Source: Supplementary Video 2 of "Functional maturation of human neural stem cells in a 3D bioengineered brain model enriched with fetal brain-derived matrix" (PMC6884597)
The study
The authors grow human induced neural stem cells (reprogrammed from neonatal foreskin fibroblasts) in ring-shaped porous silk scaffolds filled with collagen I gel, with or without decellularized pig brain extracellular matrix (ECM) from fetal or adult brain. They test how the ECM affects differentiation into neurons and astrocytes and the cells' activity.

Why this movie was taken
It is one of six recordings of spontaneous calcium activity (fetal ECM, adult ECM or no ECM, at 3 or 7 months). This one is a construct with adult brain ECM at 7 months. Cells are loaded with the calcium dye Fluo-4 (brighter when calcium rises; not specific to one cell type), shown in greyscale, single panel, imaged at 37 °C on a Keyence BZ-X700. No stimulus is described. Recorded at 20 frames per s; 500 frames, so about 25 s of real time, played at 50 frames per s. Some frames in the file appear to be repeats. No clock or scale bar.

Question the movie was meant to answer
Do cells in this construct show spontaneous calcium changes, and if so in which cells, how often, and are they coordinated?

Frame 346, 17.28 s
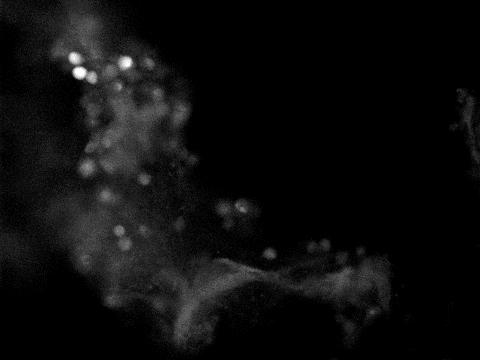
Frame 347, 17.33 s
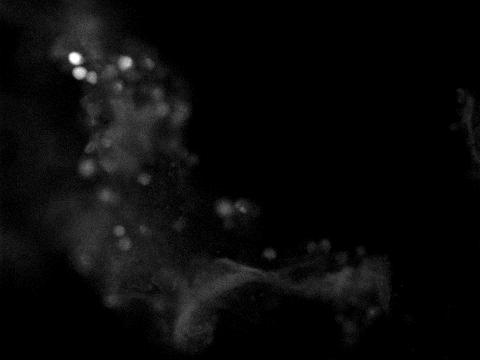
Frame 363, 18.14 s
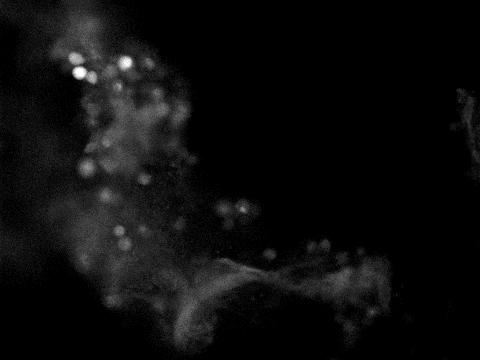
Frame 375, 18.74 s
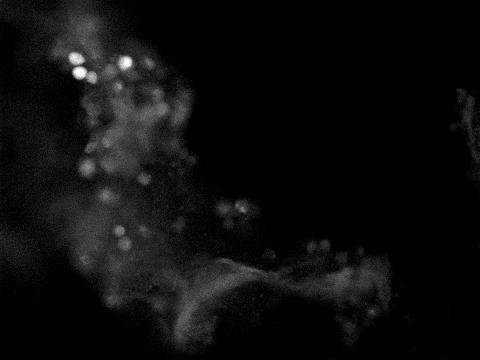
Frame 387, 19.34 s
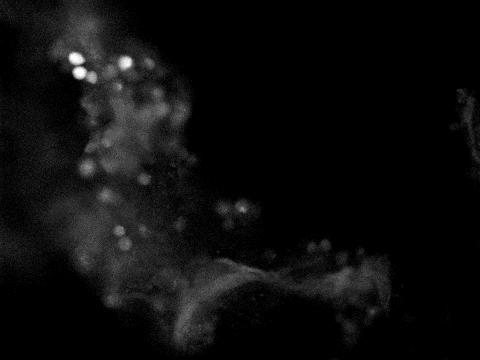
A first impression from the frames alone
One cell switches from a single isolated transient to sustained bursting with elevated calcium between bursts. Frames: this soma fires sharply near 9.5 s and clears over seconds. From about 17.2 s it rises in two quick steps, then bursts every 0.5 to 0.9 s to the end. It stays well above its pre-17 s level between bursts and is intense enough to rescale the display. Established: repeated spiking loads calcium faster than pumps and exchangers clear it. Inference: it may have crossed into a self-sustaining burst mode (persistent inward current, slow depolarisation), gained recurrent or tonic input, or be moving toward calcium overload. No stimulus is described, and the record ends before the state does.

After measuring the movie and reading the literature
A brain-model cell starts firing regularly and continues
One cell in a lab-grown human brain model goes from a single calcium flash to a regular train of 12 flashes about 0.66 s apart, and cells in four of the paper's five other movies also start such trains abruptly, so it looks like an ordinary bout of firing whose trigger was not tested.

The cell is real and behaves as described. The movie is rescaled frame by frame, so everything else darkens when this cell flashes. With that removed, and using only rim pixels that never saturate, the soma at (75,58) shows a slow hump at 3.8 s, one sharp transient at 9.5 s, and baseline calcium at 12-17 s. At 17.2 s it rises in about 0.15 s, then flashes 12 times, every 0.66 s on average (CV 0.15), until the record ends. Troughs climb from 0.21 to 0.65 dF/F. All 12 flashes match the outline of the 9.5 s event (r = 0.82-0.95), so a second cell is unlikely, though one side of the soma responds more slowly.

Why calcium stays up was tested, and the simplest version failed: adding copies of the 9.5 s transient predicts troughs nearly twice as high as seen (observed/predicted 0.55-0.58). Overlap is therefore more than enough to raise the baseline, and something trims it, perhaps dye saturation or faster clearance. No extra baseline shift is needed, and decay in the train is not slower than after the lone event. Both argue against failing clearance or overload, but the end of the train is not seen. "Regular repetitive firing" is safer than "bursting": one spike, a cluster or a plateau look alike here.

The switch is not peculiar to this cell. Plotted traces show eight abrupt train starts in four of the five other movies, covering fetal ECM and no ECM at 7 months and fetal and adult ECM at 3 months. One, in the no-ECM movie, repeats the pattern closely: isolated events, then a train to the end. Other trains stop and calcium falls. The 3-month no-ECM movie has no detected activity at all, so its lack of trains says little.

What starts a train is untested: there is no voltage, blocker or cell-type data. Intrinsic bistability (modelled in motoneurons) and synaptic input remain open. Timing against one cell that resumed just before was not significant (p = 0.055).

The source paper reports 0.5-3 Hz oscillations, which include this cell, and plots traces that step into activity (Fig. 5i, Supp. Figs 4-5) without discussing switching in the passages read. Asynchronous firing in human stem-cell neurons is known.

One weak lead: some trains on raised calcium speed up (3 of 7 significantly; not the target). The trains were hand-picked, and faster firing itself raises calcium.

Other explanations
1. Intrinsic bistability / persistent inward current as trigger: fits abrupt starts and stops; untested. About 35%.
2. Synaptic or network drive as trigger: no general event at 17.2 s. (240,229) resumes at 16.85 s, but alignment with the target is not significant (0.107 s against 0.170 s shifted, p = 0.055, one pair picked after looking). Several weak spots also change near 17 s, not tested. About 35%; the remainder undecided.
3. Calcium overload / dying cell: against it, decay is not slowed, troughs are lower than simple overlap predicts, and other trains clear. For it, troughs are still drifting upward at the end and the end is not seen. About 5%.
4. Second overlapping cell makes the later flashes: against it, 12 of 12 footprints match; for it, the slower right side. About 7%.
5. Scaling, saturation or focus artefact: real scaling, corrected; effect stays on unsaturated pixels. About 1%.
6. Light-driven firing: starts are scattered and some trains are already running at frame 1; no dark control, not excluded.

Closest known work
PMC6884597 (source, opened): nearest. Same preparation and dye, traces of the same kind plotted. Left as new: only the per-cell description of the switch and the overlap measurement.
PMC4582178 (opened): human PSC cortical neurons with OGB; TTX-blocked transients, asynchronous firing by day 108, asynchronous transients under CNQX+APV. Differs: no quiet-to-train switch in the passages read.
PMC11452489 (opened): calcium imaging with whole-cell recording; large transients stem mostly from spikes on plateaus. Says what flashes may be; different cultures.
PMC12644004 (opened): motoneuron model toggling between quiet and self-sustained firing, with accelerating firing under some conditions. Spinal, voltage-based.
PMC9399774 (opened): mouse cortical cultures; burst behaviour almost exclusive to surviving neurons, weighing against an overload reading.
PMC4379917 (abstract only): human midbrain neurons with 3-5 transients per min; slower.

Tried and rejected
Autoscaling as the cause. Second cell by footprint (the first 18.2 s map used wrong frames, r = 0.08, corrected to 0.93). Separate baseline step. Exact linear summation with the measured template: overshoots troughs. Lock-step with (240,229): p = 0.055. Counting trains: the fixed-threshold detector missed the 3-month trains; a noise-scaled one missed known trains in Videos 3 and 5 and flagged dim spots in Video 6; after subtracting local background those vanished and the known trains were found. That last detector also lists weak starts (16 in this movie) that I did not verify and do not count.

